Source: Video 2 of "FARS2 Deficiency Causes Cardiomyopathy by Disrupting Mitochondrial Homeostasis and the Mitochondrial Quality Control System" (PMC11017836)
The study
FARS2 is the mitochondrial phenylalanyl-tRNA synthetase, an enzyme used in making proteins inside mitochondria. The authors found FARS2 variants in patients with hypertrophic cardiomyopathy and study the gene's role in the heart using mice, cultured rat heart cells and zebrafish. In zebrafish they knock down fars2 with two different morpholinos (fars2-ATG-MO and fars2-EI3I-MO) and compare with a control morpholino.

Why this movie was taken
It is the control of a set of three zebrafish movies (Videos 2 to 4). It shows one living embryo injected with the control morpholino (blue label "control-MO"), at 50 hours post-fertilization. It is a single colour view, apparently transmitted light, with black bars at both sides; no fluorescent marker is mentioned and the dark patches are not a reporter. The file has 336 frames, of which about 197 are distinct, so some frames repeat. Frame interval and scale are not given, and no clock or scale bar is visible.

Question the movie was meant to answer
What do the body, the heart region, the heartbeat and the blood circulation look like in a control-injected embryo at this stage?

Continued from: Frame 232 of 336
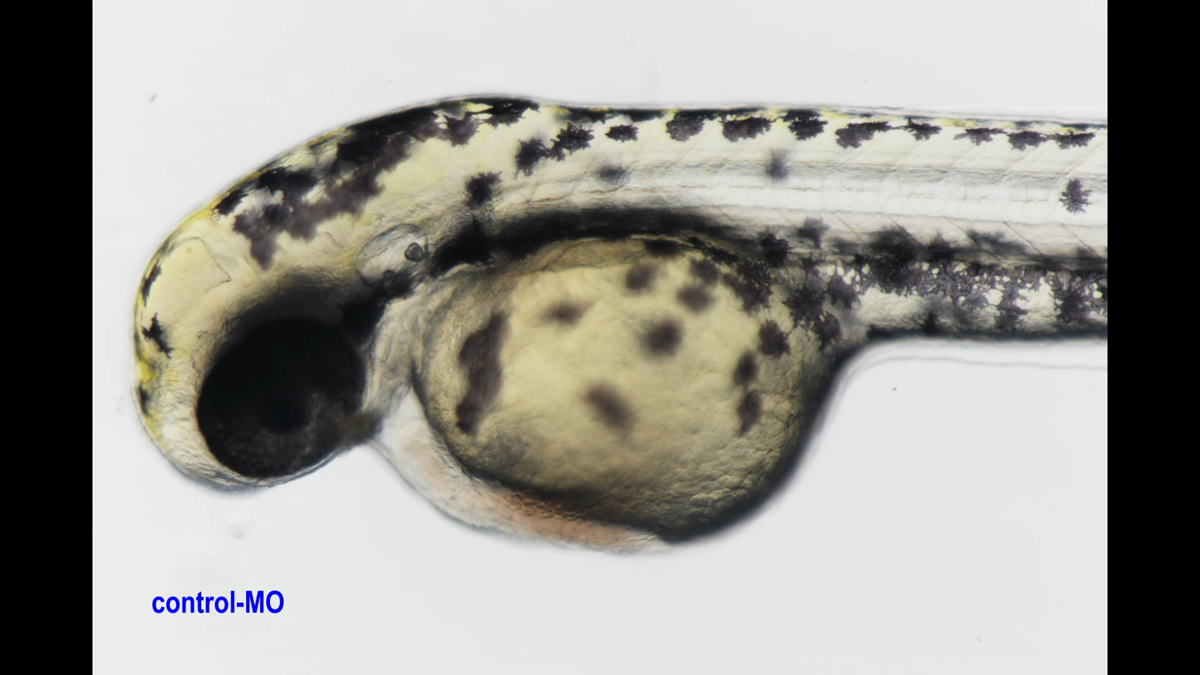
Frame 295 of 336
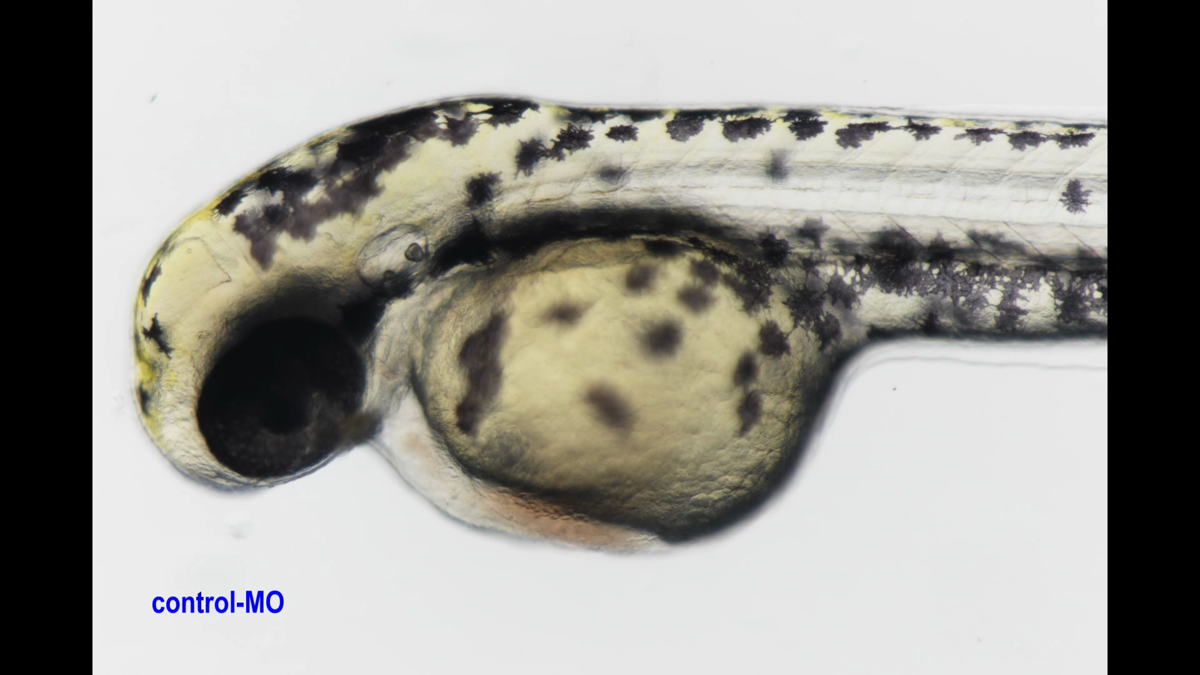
The heart is still beating in its steady state, about four to six beats on, with no visible build-up of blood. Near the end of the interval the gill end is full while the yolk end is almost clear; then the yolk end fills strongly as the strip pales, and finally it clears partly, blood gathers in the middle and the strip evens out again. This is the alternation expected of ventricle and atrium drawing on the veins, although no wall can be traced and the order between the instants is not seen.

The same beat frequency fits the first and second halves of the movie up to here to within about 1%, which suggests that the pacemaker, a ring at the venous pole in zebrafish of this age (PMC7914448), is holding its rhythm. The snug pericardium, unchanged strip width and continuing red-cell movement in the trunk vessels argue against congestion. Steady beating fits an adequate ATP supply, but embryonic hearts may also draw on glycolysis, so it does not by itself show that mitochondria are healthy.

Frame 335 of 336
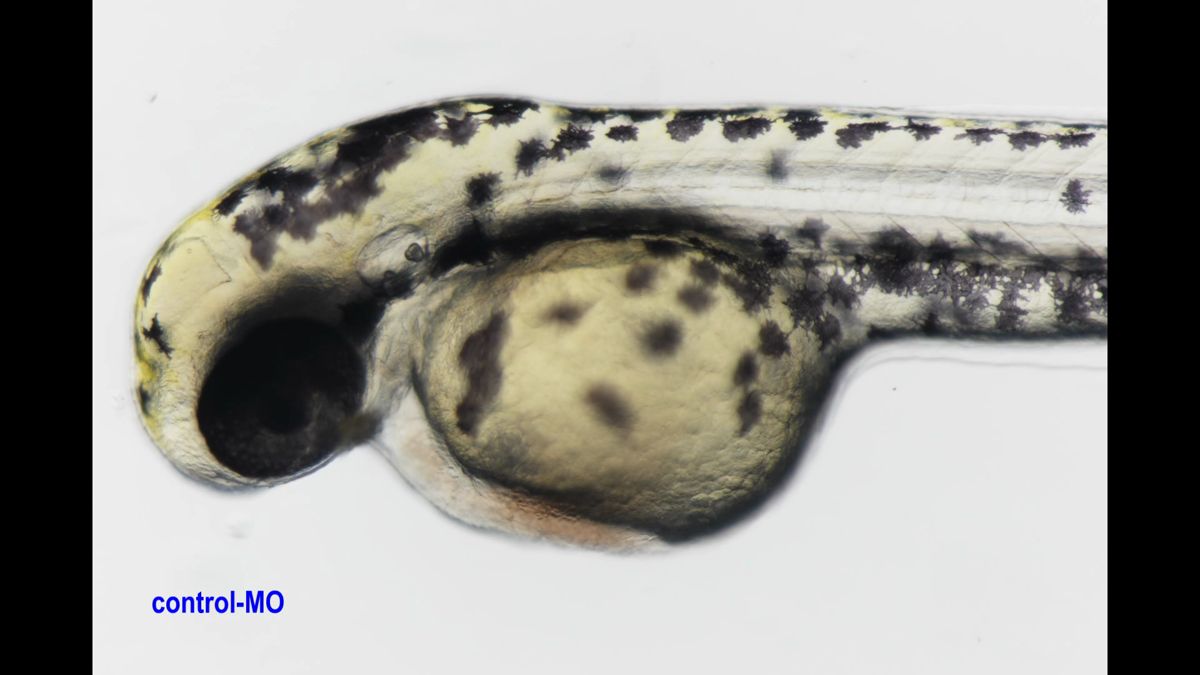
The heart ends the movie still beating, probably with the atrium refilling and the ventricle losing blood. In the last change the yolk end of the heart goes from nearly clear to strongly tinted, the blush at the gill end fades, and the red-cell strip under the yolk, evenly tinted before, becomes paler and grainier. Venous blood entering a relaxing atrium as the ventricle contracts would give this distribution, though no chamber wall can be traced.

Over the whole movie the pericardium stays snug, the strip neither swells nor drains for good, and the trunk remains straight and still. Red cells move throughout in the dorsal aorta and cardinal vein below the notochord, in vessels of the head and in the fan-shaped vein over the yolk. This control embryo therefore shows a regular cardiac rhythm that drives blood through the body, without visible oedema or venous congestion, the baseline for judging the fars2 knockdowns. Flow speed and direction, heart rate, ejected volume and mitochondrial function remain unmeasured.

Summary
The embryonic heart works as two pumping chambers in series: venous blood from over the yolk collects at the atrial side, passes to the ventricle and leaves toward the gill arches. Haemoglobin in the red cells makes this exchange visible. The embryo is shown at only 54 instants, each held for about six frames, so every change is a single step. At frame 8 the blush at the gill end of the heart, probably the ventricle, faded as the yolk end, probably the atrium, filled; at frame 14 this reversed. The two ends kept exchanging tint to frame 335, with a nearly clear atrial end returning at even spacings around frames 14, 70, 127, 182 and 238. The venous strip paled by about a tenth whenever the atrial end filled and recovered when it emptied, probably veins discharging into a relaxing atrium. At each new instant red cells were also rearranged in the dorsal aorta and cardinal vein, in head vessels and in the vein fanning over the yolk, while muscle stayed still. Throughout, the pericardium stayed snug, the strip neither swelled nor drained for good, and the trunk stayed straight and still.

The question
The movie answers most of the question. The body is clear in any frame (for example 1, 202 and 335): the embryo has a straight trunk, a pigmented eye, an ear with an otolith and normal-looking melanophores. The heart region is clear in outline, with no visible pericardial oedema or venous congestion. The heartbeat shows as repeated blood shifts, for example between frames 7 and 8, 188 and 189, and 206 and 207; chamber walls are too faint to measure contraction strength. Circulation is present: red cells move through the trunk vessels, although single cells, speed and direction cannot be followed. In the two knockdown movies of this set no comparable change was found in the trunk, though their curved bodies lie partly out of focus. One embryo gives a baseline, not its variability.

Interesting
1. The front margin of the yolk moves with the heart. It shifts back and forth by about 1% of the eye's width in time with the beat, while the rear yolk margin and back do not. The beating heart probably pushes and pulls on the yolk, though changing blood against the margin could add to the apparent shift. Confidence is moderate. Tracking the yolk edge and chamber walls in high-speed video would test it.

2. The inflow strip pales but never clears, so the venous inflow may act as a compliant reservoir. Confidence is moderate for persistent blood, low for its function. Labelled red cells and endothelium would separate vein from atrium and show any residual volume.

3. The rhythm is regular, but its rate and the order of chamber movements are hidden by sampling about twice per beat. The apparent 13-frame return is just two instants; the slow slip between them fits a beat of about 14 frames or about 11, and these two choices run the sequence in opposite directions. If playback were real time at 25 frames per second, they would mean about 106 or 135 beats per minute; at 30, about 127 or 162. Embryos slightly older than this beat at about 133 per minute, and 129 in tricaine (PMC13498993), so more than one choice remains plausible. Confidence is high that the order and rate cannot be settled here. Timestamped recording at 30 or more true images per second and known temperature would settle both.

